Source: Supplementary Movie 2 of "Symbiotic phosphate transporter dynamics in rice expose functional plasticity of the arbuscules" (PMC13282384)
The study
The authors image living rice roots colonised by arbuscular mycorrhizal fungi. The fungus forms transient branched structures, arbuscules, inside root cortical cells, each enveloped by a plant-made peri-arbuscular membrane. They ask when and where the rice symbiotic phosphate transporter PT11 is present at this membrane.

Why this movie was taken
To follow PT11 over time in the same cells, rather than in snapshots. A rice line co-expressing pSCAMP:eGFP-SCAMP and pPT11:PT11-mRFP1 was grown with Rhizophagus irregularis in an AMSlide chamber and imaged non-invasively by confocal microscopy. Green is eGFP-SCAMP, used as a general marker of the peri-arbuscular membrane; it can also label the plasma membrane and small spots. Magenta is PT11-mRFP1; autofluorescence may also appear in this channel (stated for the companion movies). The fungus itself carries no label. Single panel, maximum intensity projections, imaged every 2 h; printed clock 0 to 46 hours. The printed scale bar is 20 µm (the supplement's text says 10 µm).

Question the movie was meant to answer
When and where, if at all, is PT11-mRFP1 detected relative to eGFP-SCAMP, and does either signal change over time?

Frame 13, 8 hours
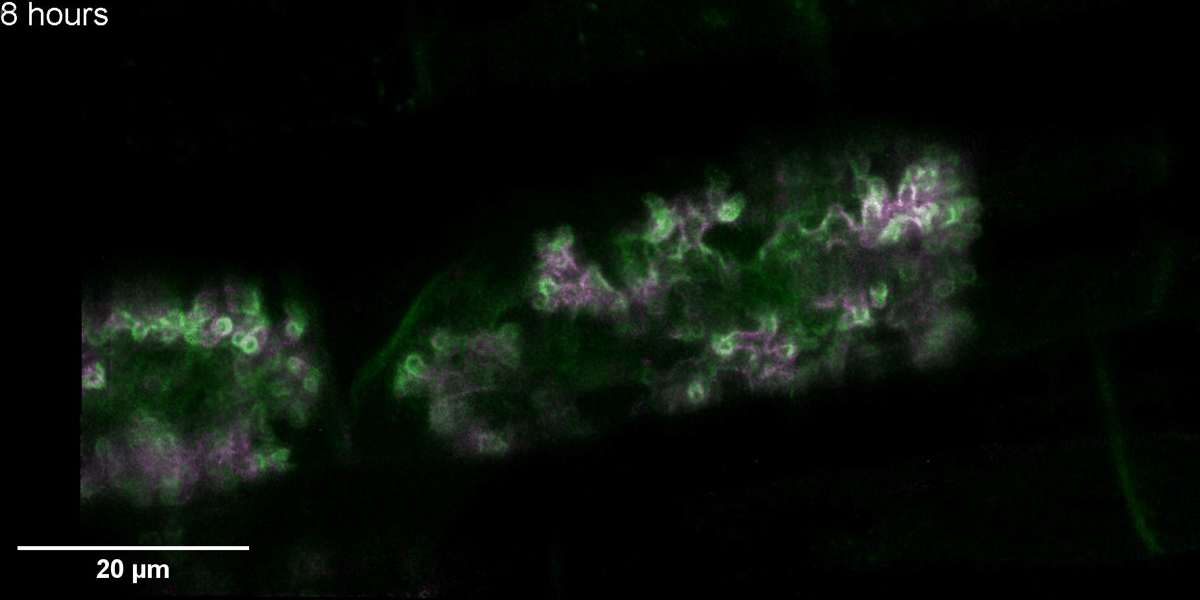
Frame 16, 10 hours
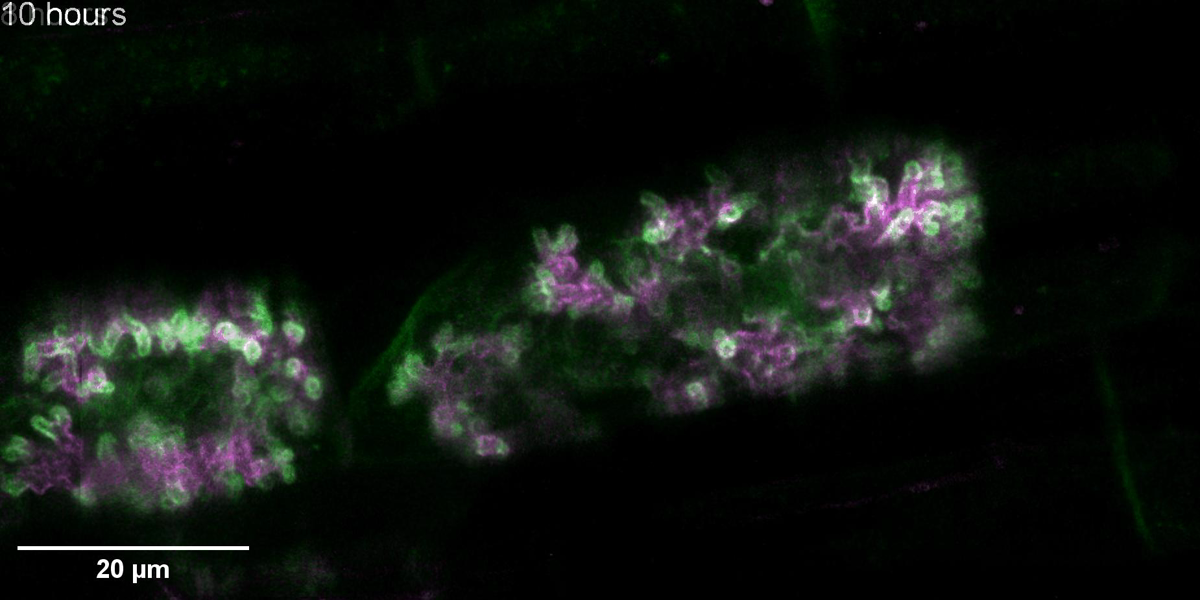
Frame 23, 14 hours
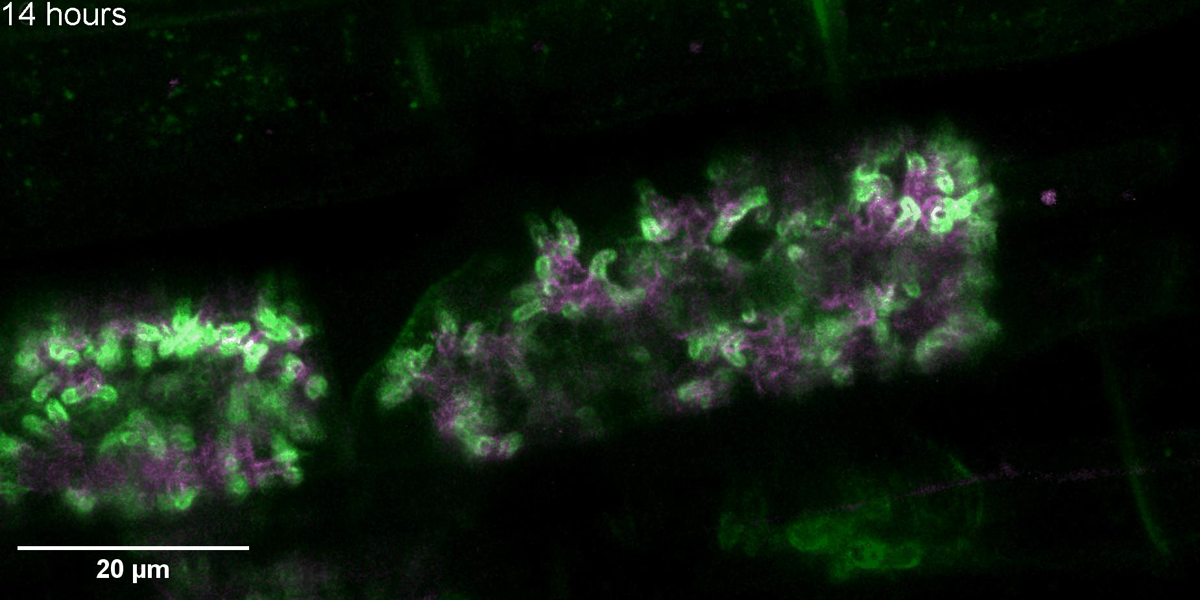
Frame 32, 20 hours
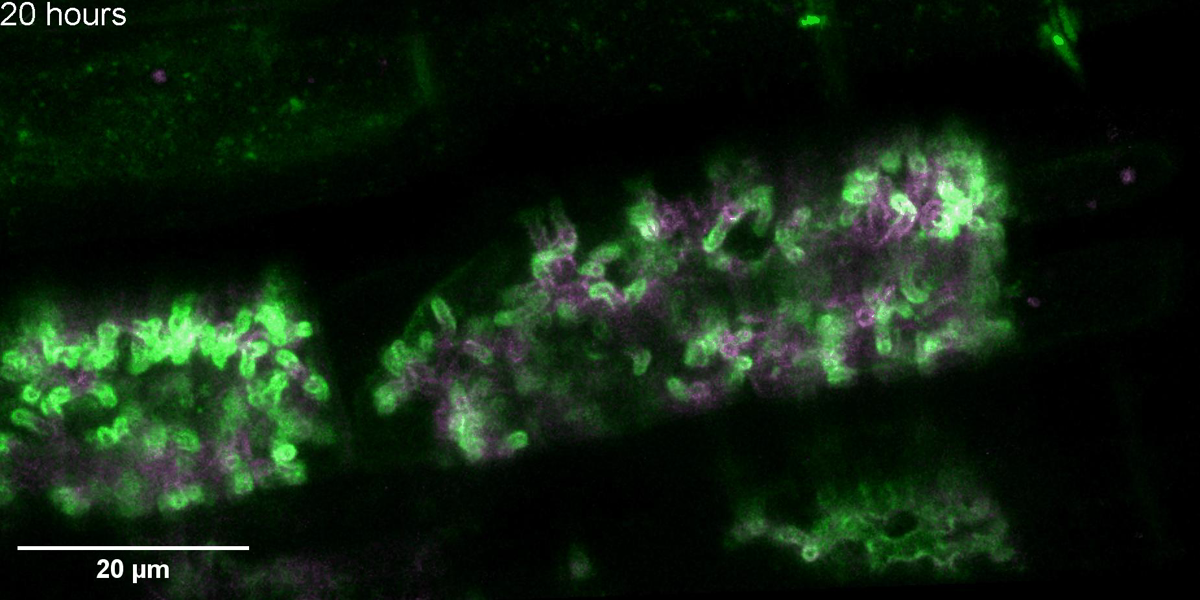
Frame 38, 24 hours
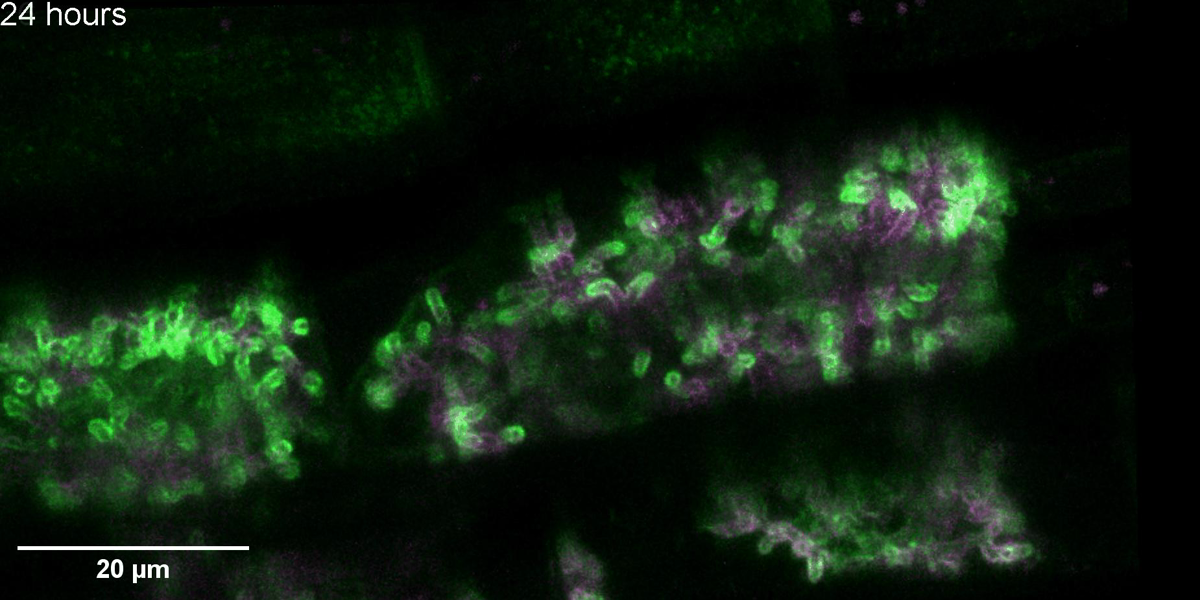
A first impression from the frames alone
Peri-arbuscular membrane splits into SCAMP-rich blunt fingers and a PT11-rich, SCAMP-poor mesh. Seen: from 8-10 h rounded ends and 3-5 µm fingers are lined by SCAMP, while the wavy membrane they rise from carries PT11 with little SCAMP; at 10-12 h parts of the neighbour show thin PT11 lines almost without SCAMP. The split lasts more than 12 h, with many fingers staying in place. Known: the membrane has trunk and fine-branch domains, with PT11/PT4 on fine branches. Inference: there is a further tip domain, either a membrane-addition zone or a region that excludes PT11. It also means SCAMP is not a uniform marker of this membrane, so a PT11/SCAMP ratio is not simply PT11 density.

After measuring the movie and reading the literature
Membrane marker crowds branch ends; transporter also there
Around the fungal branches inside a rice root cell, the plant's membrane marker SCAMP is concentrated on the blunt branch ends while the phosphate transporter PT11 lies on both the ends and the strands between them, so the two-colour picture looks split; the authors already describe this SCAMP enrichment at tips and warn about it.

What cannot be tested comes first: there are no single sections, no fungal stain and no recovery experiment, so true densities, the identity of the fingers and any cause stay open. One measurement also speaks against a perfectly even transporter. On three traced membrane paths in one cell, PT11 at the extreme branch end is 0.69-0.83 of that on the shaft at 10-12 h, and on one path it never exceeds the mesh.

The two-toned look itself is real. From about 8-10 h, rounded ends and short fingers appear green or white over a magenta wavy mesh. Viewed alone, the red channel outlines fingers and mesh alike, while in green the fingers are bright and the mesh nearly vanishes. Green is higher at the end than in the mesh in 15 of 15 path-times, while red is at least equal in 9 of 15. Among SCAMP-bright blobs found automatically at frame 18 in two arbuscules, red is at least equal to the surroundings in 32 of 39 and never below 0.8 of it; red/green is lower in 34 of 39. The finger-to-mesh contrast in red/green stays about two-fold or more from 10 to 20 h.

All four other two-colour movies agree: 146 blobs, red at least equal in 129, below 0.8 in none, red/green lower in 120. The test picks its blobs in green, and picking them in red does not give a consistent lower ratio, so it shows that PT11 is present at the ends and not how much steeper SCAMP is. The magenta mesh is plain by eye only in Movies 3 and 5.

So this is mostly an uneven marker over a broadly distributed transporter. A zone that excludes PT11 is not supported; a SCAMP-rich end is. Whether it is a place of membrane addition is untested.

The paper already says so. SCAMP is strongest at fine-branch tips, and PT11 is more even around the entire fine branches. Fig. 3C, Fig. S8 and Fig. 6A show the same appearance. In peer review the authors warn that a reader assuming even SCAMP could think PT11 absent from the tips. Their PT11:SCAMP ratio was taken at branch tips, which reduces the ratio concern.

What remains is a lead from one cell: a slight early PT11 deficit at the very end that evens out, and a SCAMP-rich end lasting about ten hours. The first reader saw correctly, but the finding is in the source paper and its more exciting half does not hold.

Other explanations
(a) PT11 is excluded from the ends: about 2%; the ends are plainly red. (a2) PT11 is mildly lower at the extreme end at 10-12 h and evens out later: about 15%; 6 of 6 path-times at frames 16-18 for it, but 3 of 3 at frame 29 show red at the end above the shaft; only three paths in one cell, and fixed hand-drawn ends can slip off the membrane. (b) Mesh and fingers lie at different depths: about 5%; the red line runs unbroken from finger through neck to mesh in projection, but sections are needed. (c) Mesh is vacuolar or autofluorescent red: about 3%; it forms thin outlines, while vacuolar mRFP1 is a diffuse fill. (d) Display scaling: it sets which pixels look magenta or white, about 5% as a full explanation. (e) Ends are membrane-addition zones: possible, untested.

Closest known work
PMC13282384 (source, opened) is the nearest: same reporters, fungus and movie; states SCAMP tip enrichment and even PT11. Left as new: only a tip-to-mesh time profile in one cell. PMC11808451 (AMSlide, passages opened): same SCAMP line; the passages read do not mention tip enrichment. PMC7145992 (SNAREs, passages opened): trunk and fine-branch domains with transporters on fine branches; no SCAMP-rich end. PMC6558636 and PMC13655796: seen in search only. Kobae and Fujiwara on SCAMP, and exocyst work in Medicago: cited or recalled, not opened.

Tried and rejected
PT11 exclusion from ends: rejected; a mild early deficit is not. Stitching, saturation and bleed as the cause: rejected. Ridge correlation with a 2 h self-comparison: the positive control failed in the large arbuscule, and the shifted null failed in the neighbour crop, so it is supporting only. Blob test with red seeds: shows selection bias, so not used to compare steepness. Trend after frame 32: dropped. Movie 1: too coarse. Eight searches returned no published SCAMP-rich end domain outside the source; the index is limited.

